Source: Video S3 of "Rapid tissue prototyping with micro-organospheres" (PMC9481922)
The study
The authors use droplet microfluidics to make micro-organospheres (MOSs), small gel droplets (about 200-500 µm across) of basement membrane extract in which patient-derived cells grow as miniature 3D tissues, and test them as models for drug, infection and immune-cell assays.

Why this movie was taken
It is part of a test of whether MOSs can be used to assay CAR-T cells. A human colorectal cancer (CRC) organoid line carrying mCherry-HER2 was grown as MOSs. Three stacked panels, labelled in the frames: top, HER2+ CRC MOSs alone; middle, with non-transduced PBMCs (blood mononuclear cells); bottom, with CAR-T cells specific to HER2. Red is mCherry-HER2 in the tumour cells, and the authors use its intensity as a viability readout; grey is transmitted light. The immune cells are not described as having a fluorescent label. Filmed on an Incucyte S3; the printed clock runs from 0 to 2 days. Each field is about 1.75 × 1.29 mm as printed. Frame interval is not stated.

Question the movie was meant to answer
How do the tumour cells and their red signal behave over time in each of the three conditions, and do the conditions differ?

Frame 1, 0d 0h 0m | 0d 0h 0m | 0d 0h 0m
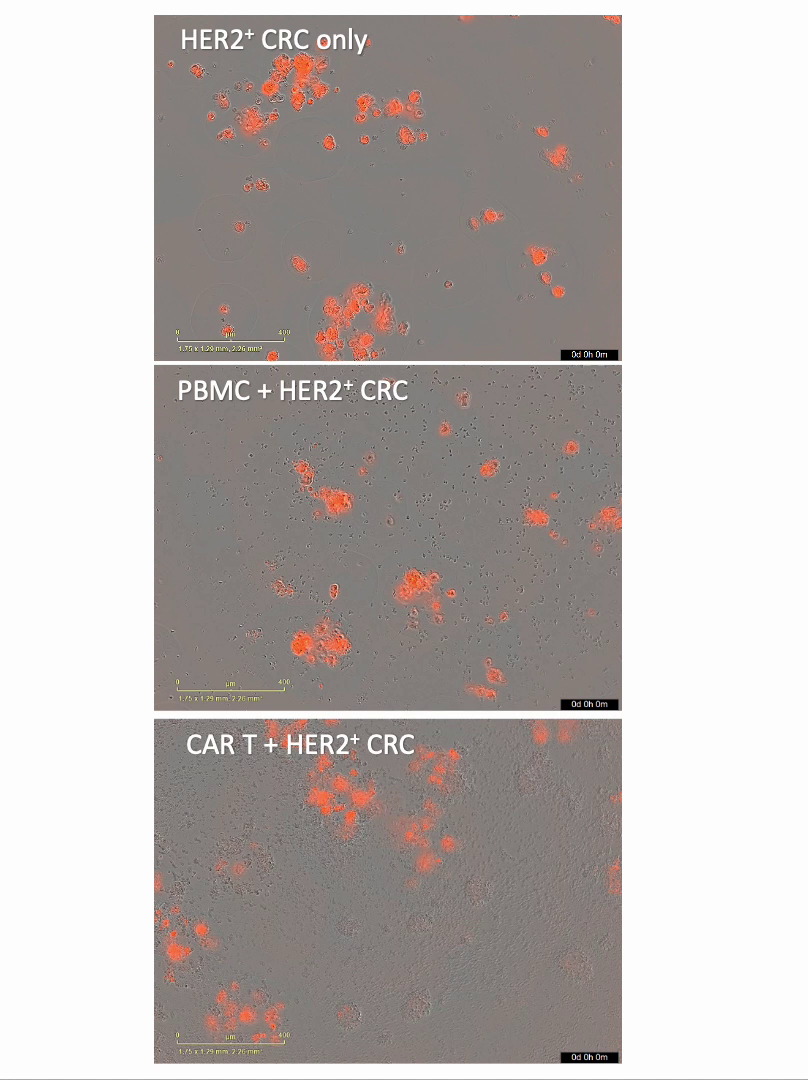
The tumour cells here are colorectal carcinoma growing as small epithelial clusters inside droplets of basement membrane gel, whose faint round outlines show around some clusters in the tumour-only well. They carry mCherry-HER2, so the signal marks both the tumour cells and the antigen the CAR-T cells recognise. A CAR-T cell that binds HER2 should be activated without needing peptide on MHC; in other systems it then releases perforin and granzymes, secretes cytokines and divides. To kill here, it must first reach its target through or around the gel. The PBMCs lack the receptor, so they control for the presence of immune cells, apart from any alloreactivity.

At time zero tumour clusters in all three wells are mCherry-positive, most of them compact and lobed, so the reporter gives no sign yet of widespread loss. Small unlabelled cells, presumably PBMCs, lie scattered and mostly single between the tumour clusters. The CAR-T well holds a much denser carpet of small cells plus rounded, granular, mCherry-poor aggregates, probably T cells already clumped from their expansion culture, though dim tumour material is possible. Its tumour clusters look softer, which may be focus rather than damage. Because immune-cell density and tumour load differ at the start, each well is best compared with its own beginning.

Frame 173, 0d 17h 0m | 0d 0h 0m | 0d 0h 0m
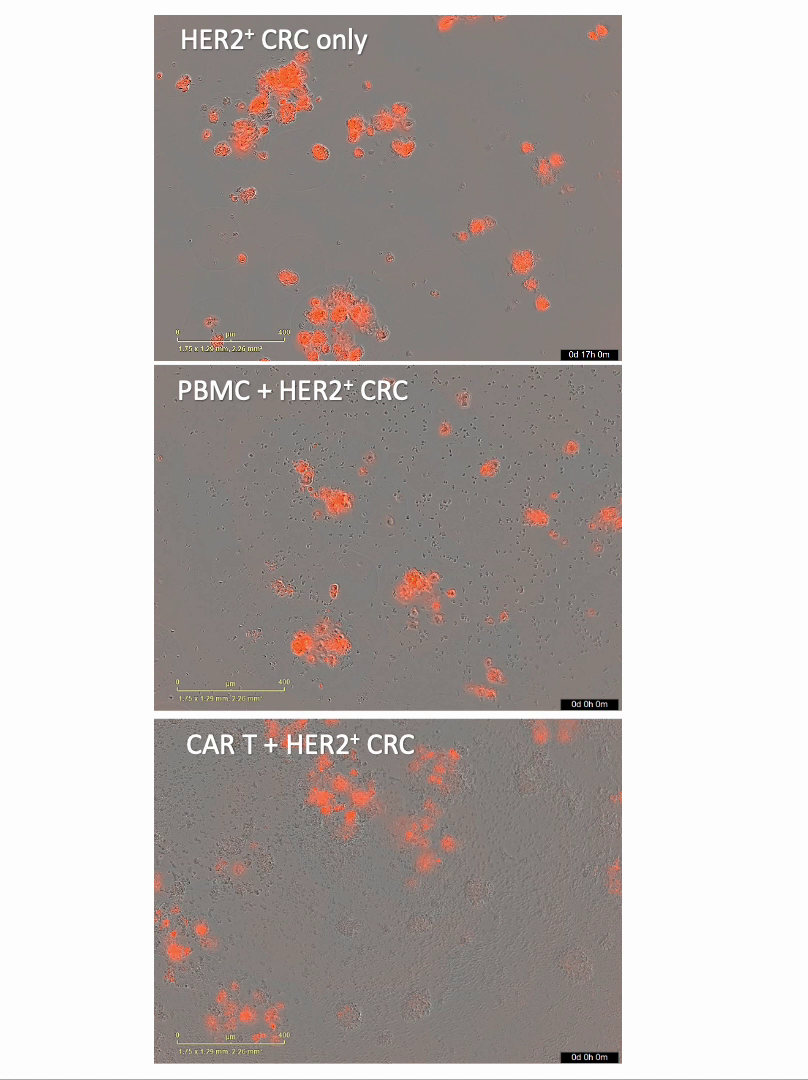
Left alone, the tumour cells grow and organise themselves into tighter epithelium over 17 hours. Only this well has advanced: the PBMC and CAR-T wells are still at 0 h, so their unchanged tumour cells say nothing yet about resistance or killing.

The tumour cells gradually round up ragged clusters into smoother, compact bodies, and neighbouring lobes in the largest group close their gaps and nearly merge. In other carcinoma organoids, E-cadherin adhesion and actomyosin tension drive such compaction, and probably do so here. Summed mCherry-HER2 rises by roughly a third, and most of that rise is a larger mCherry-positive area rather than brighter cells. One compact, isolated cluster widens its footprint by about 60% at nearly constant brightness. Compaction alone would shrink a cluster, so growth probably contributes, through division or cell enlargement that cannot be resolved here; flattening or focus could add. A few small, mCherry-poor clusters remain dim, so health or reporter expression varies from the start. The clusters' shared displacement suggests drift of the gel or field rather than migration.

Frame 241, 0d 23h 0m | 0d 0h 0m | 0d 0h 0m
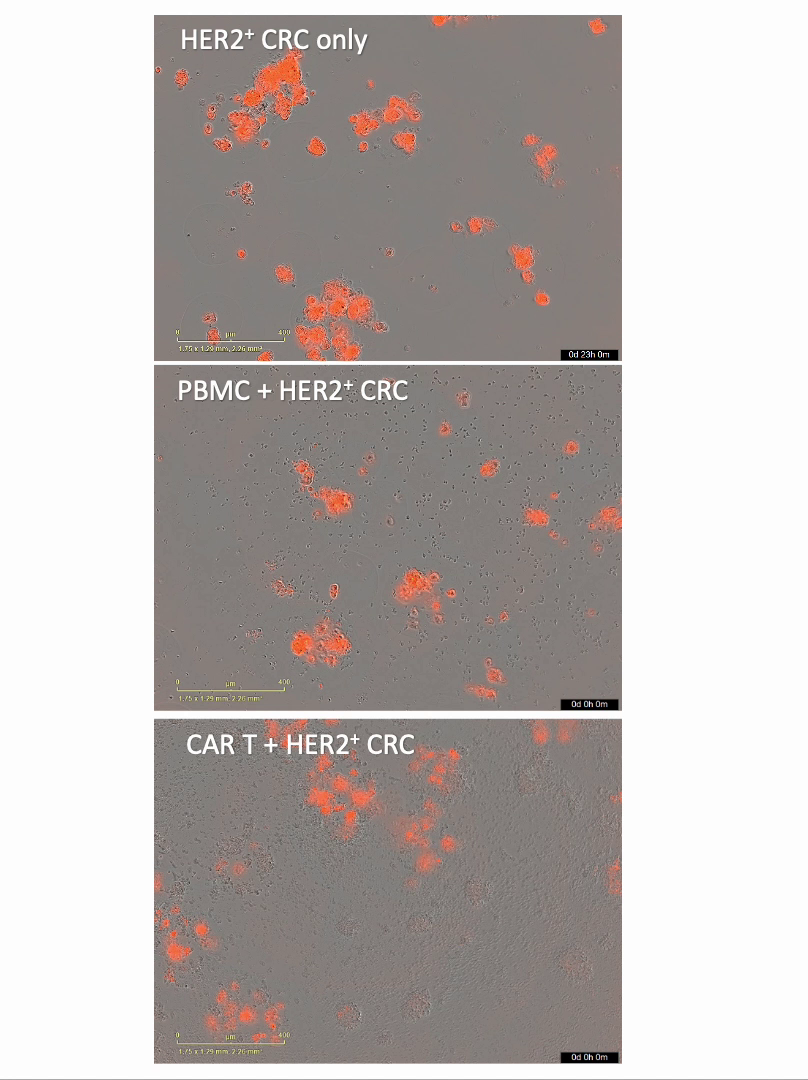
The tumour cells left alone keep pulling together, and now separate clusters join as well as individual clusters tightening. This goes beyond the shared drift, because neighbours change their spacing: in the upper-centre group the outlying lobe closes on its partner, and in the right-hand chain a small cluster comes to touch the larger one above it. Near the upper right edge, loose fragments gather into a more continuous body. The change is gradual over these six hours. Probably the cells tug on the shared gel or on thin contacts between clusters, and adhesion then holds them together; growth into the gaps could contribute.

Total mCherry-HER2 goes on climbing, by roughly 10%, and the compact isolated cluster widens by about another tenth, so the cells appear viable, antigen-positive and probably still growing at 23 hours. The small mCherry-poor cluster on the left shifts shape but stays dim, so it has not recovered the reporter. The PBMC and CAR-T wells remain at 0 h, so no comparison is possible yet.

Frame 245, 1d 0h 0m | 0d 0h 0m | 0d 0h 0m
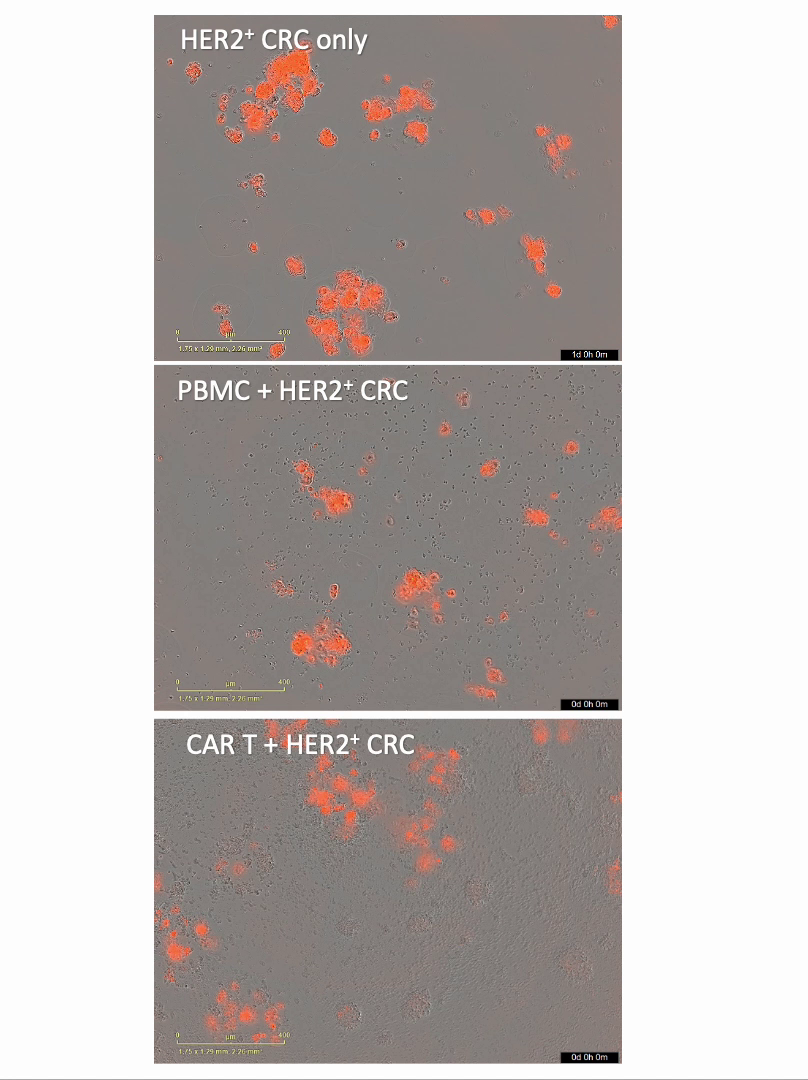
The tumour cells left alone changed little in this hour. Nearly all clusters shift together by about 50 µm, and the faint outlines of the droplets, including one almost empty of cells, shift with them. The tumour cells are therefore carried by their gel, or the plate was repositioned between scans; a coordinated step this large does not need migration. Inside the largest group, now seen almost whole within its droplet outline, the lobes keep their spacing, so adhesion and matrix are holding the arrangement.

mCherry-HER2 persists in most clusters with no clear rise or loss, giving no sign of a drop in viability at 24 hours. The right-hand chain stays in contact, but the upper right cluster again shows separate lobes. My earlier reading that its fragments were gathering into one body is weakened: they may be loosely attached, or seen at a different tilt or focus.

The PBMC and CAR-T wells remain at 0 h.

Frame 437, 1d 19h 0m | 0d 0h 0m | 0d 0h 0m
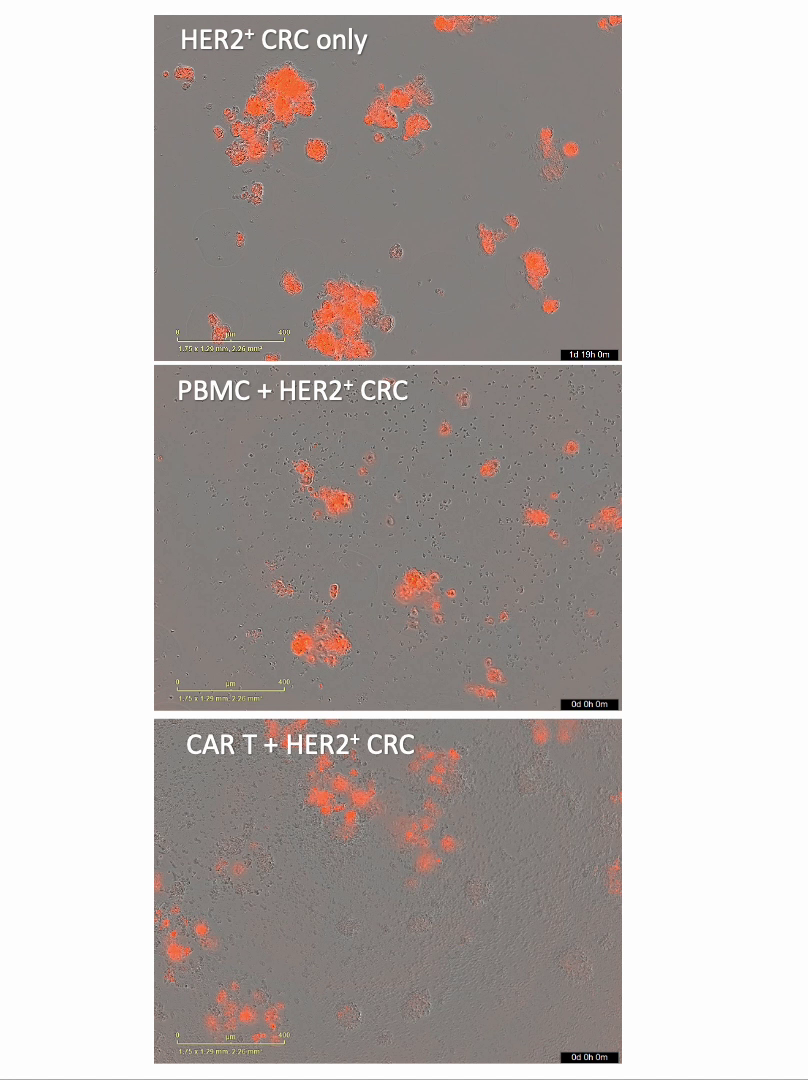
The tumour cells left alone go on merging into larger, mCherry-HER2-positive bodies over these 19 hours, gradually rather than in a burst. In the largest group, lobes that were separate at 24 hours lose most of the gaps between them and form a nearly continuous mass. The upper-left group also fills in, and the upper part of the right-hand chain becomes one smooth, elongated body. Adhesion and contraction probably drive the merging. Growth probably adds to it: total mCherry-HER2 rises by roughly another fifth, and the compact isolated cluster, which merges with nothing, widens its footprint by about half, although flattening or overlap in depth could mimic some of this.

Not every cluster consolidates. At upper right, one lobe rounds into a bright, compact sphere while its neighbours become a grainy, dimmer remnant, so my earlier idea that these fragments were joining was wrong. The remnant is probably dying or shedding cells, although defocus could contribute. Some reporter loss therefore seems to occur without immune cells, a small baseline for judging killing.

The PBMC and CAR-T wells remain at 0 h.

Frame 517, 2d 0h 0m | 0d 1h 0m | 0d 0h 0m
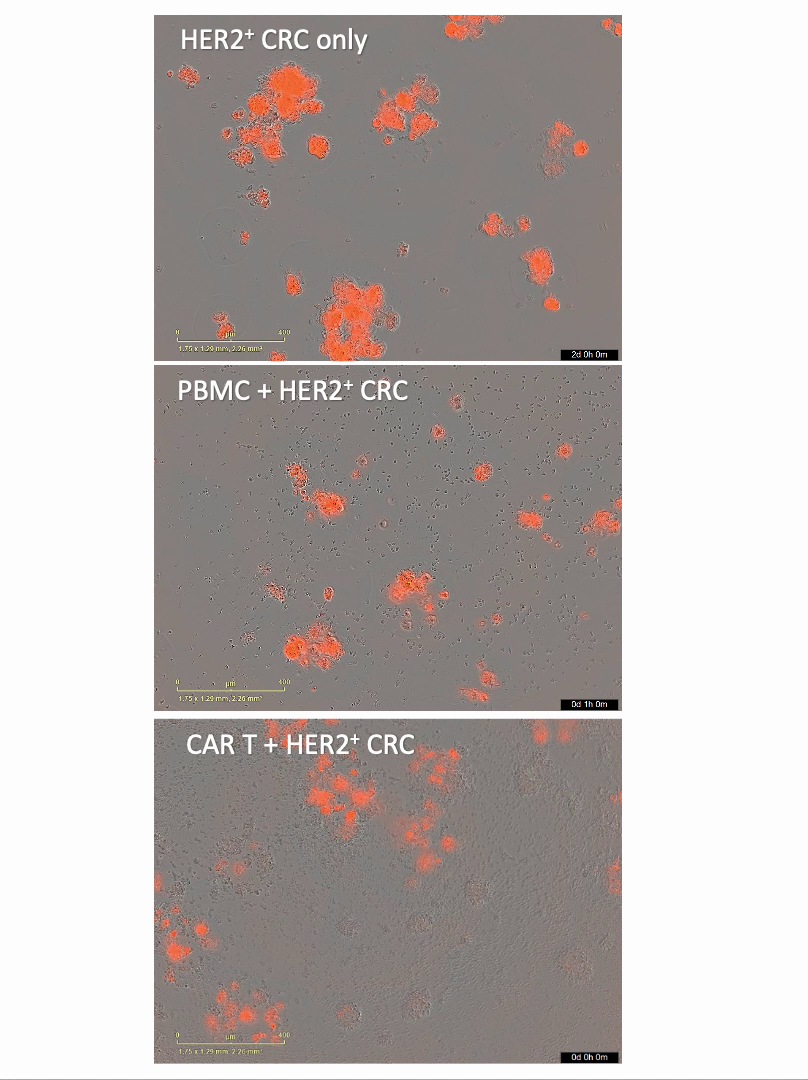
The tumour cells left alone finish two days viable and still mCherry-HER2-positive, with consolidation continuing unevenly. One ragged cluster beside the right-hand chain pulls into a rounder body, and the main lobe of the upper-left group becomes smoother and more uniformly bright, consistent with continued adhesion and contraction. In the largest group a clear gap shows between lobes by 23 hours of day two and remains. My earlier "nearly continuous mass" therefore overstated the fusion: the lobes probably adhere as a branched or ring-like body, which a tilt or focus change during the accompanying shift could have exposed. The grainy upper-right remnant stays dim but keeps some reporter, so if it is dying, it is doing so slowly.

The PBMC well now reaches 1 hour. Tumour clusters and PBMCs shift together by about 30 µm, so this is field or plate movement rather than chemotaxis. The PBMCs remain dispersed, without visible gathering on tumour cells, and mCherry persists. The CAR-T well is still at 0 h.

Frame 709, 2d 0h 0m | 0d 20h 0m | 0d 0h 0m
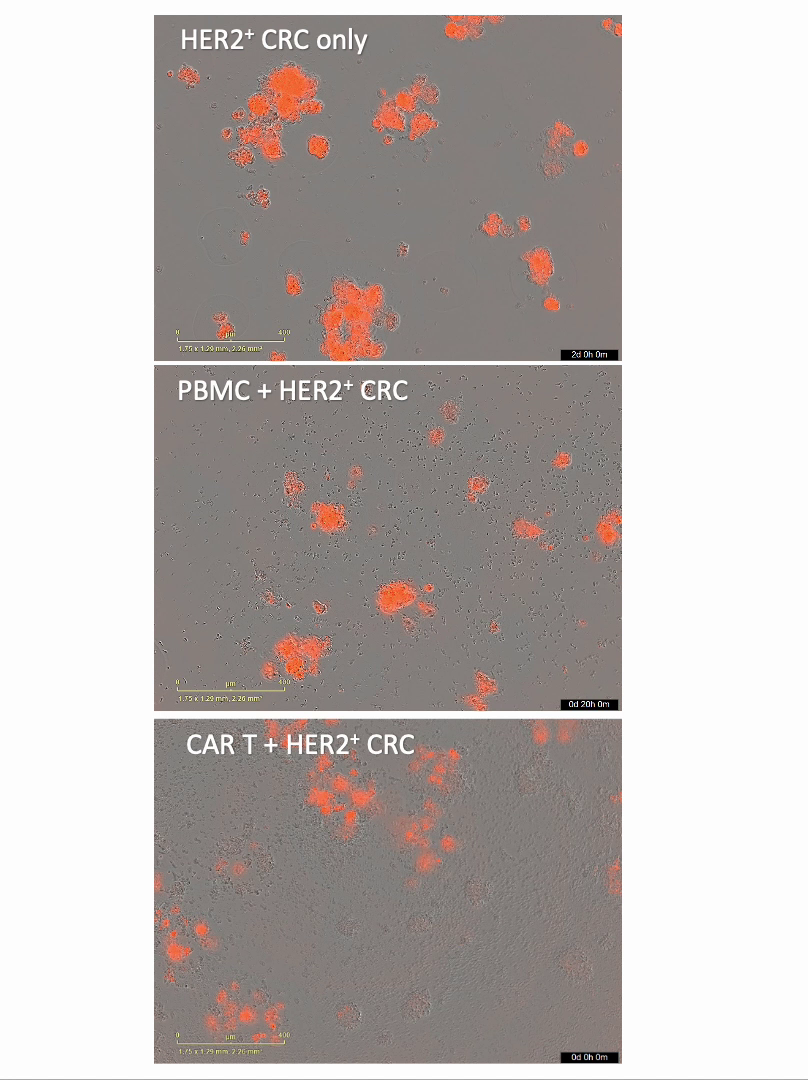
The tumour cells beside PBMCs stay largely viable over these 19 hours and remodel much as they did alone. The central group gradually gathers its ragged lobes into a smooth, mCherry-HER2-bright oval, the cluster at the right edge tightens, and the upper-left cluster becomes rounder. Adhesion and contraction probably drive this, so the presence of immune cells does not block it. Total mCherry-HER2 rises by about a fifth, so the tumour probably still grows, though by less than the tumour alone gained by a similar age. Different fields and starting clusters could explain that gap.

Consolidation is uneven here too. The lower-left group draws into a dome by about 7 hours, but by 20 hours it is ragged again with a side lobe set apart, perhaps through loosening or rotation. A few small clusters become dimmer or grainier, including one at upper right late on. Similar patchy loss occurred without immune cells, so it need not be alloreactive killing.

Most PBMCs remain scattered, with no obvious swarming onto tumour cells, as expected without a HER2 receptor, though brief contacts would be missed. The CAR-T well is still at 0 h.

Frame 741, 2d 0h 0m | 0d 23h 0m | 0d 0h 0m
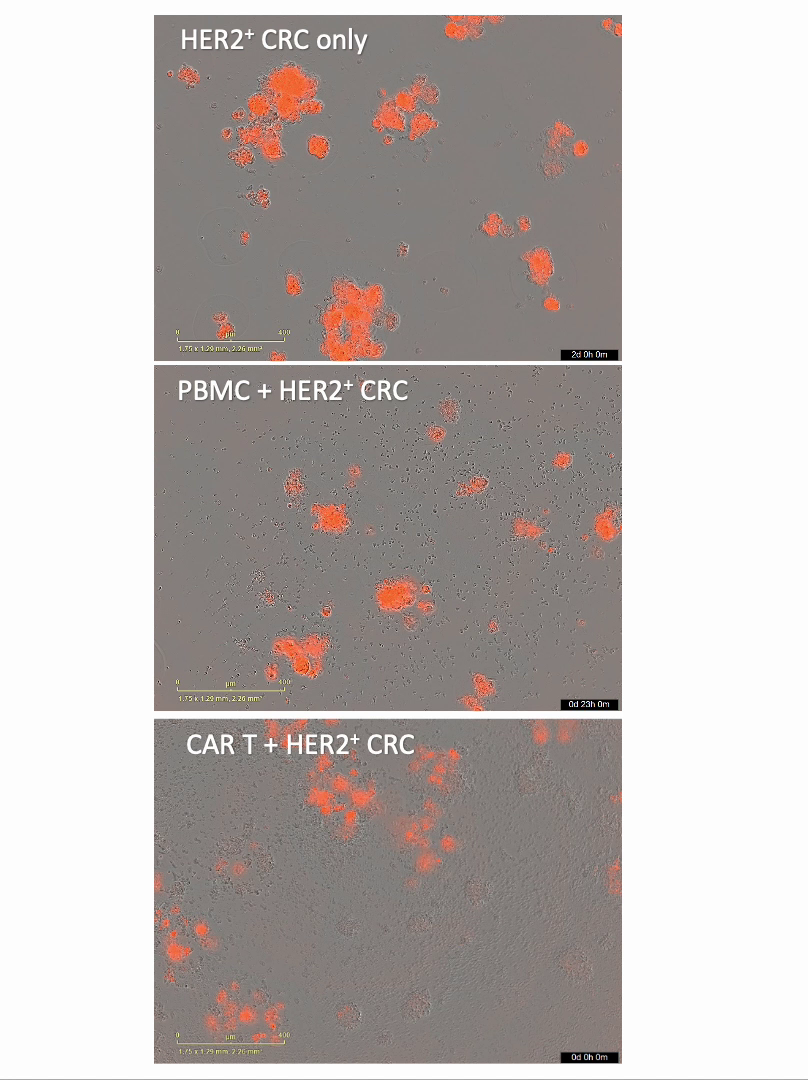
The tumour cells beside PBMCs keep rearranging over these three hours, and their mCherry-HER2 shows no widespread loss, so most still appear viable at 23 hours. The fastest changes come in the first hour. The lower-left group resolves into a branched body with a smooth, bright lower lobe, and a small cluster to the upper right of the central oval swings from upright to elongated sideways. Both keep their new form afterwards. Such a quick change is more likely rotation of a loosely held cluster, or a shift between lobes, than growth. The branched body favours that over my suggestion that the lower-left group was loosening apart.

The right-edge cluster rounds up further, consistent with continued contraction, while the central oval still has separate small satellites, so contact alone has not fused them. The dim, grainy clusters stay much the same, with no clear sign of spreading death. PBMCs remain dispersed, without a visible attack on tumour. The CAR-T well is still at 0 h.

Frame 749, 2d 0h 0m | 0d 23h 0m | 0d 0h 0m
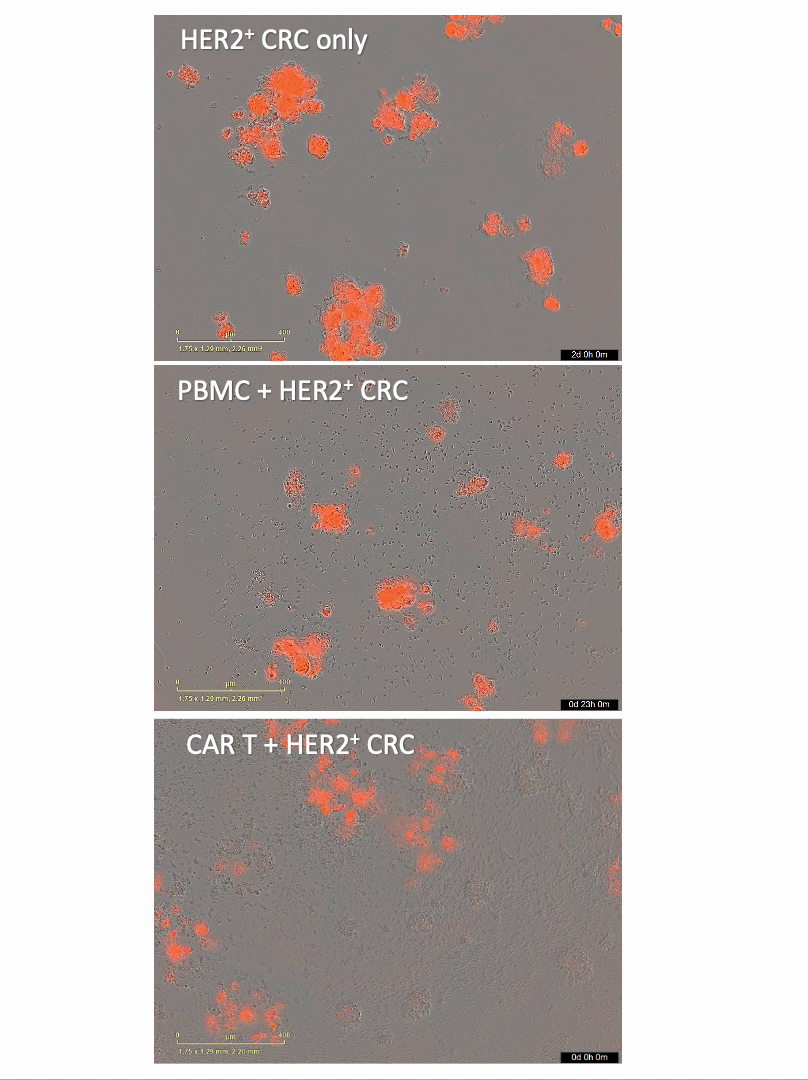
The tumour cells and PBMCs did not visibly change, because no biological time passed: all three clocks read the same as before, and every cluster, satellite and scattered PBMC keeps its place and form. This stillness is therefore no evidence that remodelling has stopped or that the PBMCs are inert. The evidence still stands at 48 hours for tumour cells alone and 23 hours for those beside PBMCs, with mCherry-HER2 retained in most clusters of both wells. The CAR-T well remains at 0 h, so HER2-directed killing is still untested.

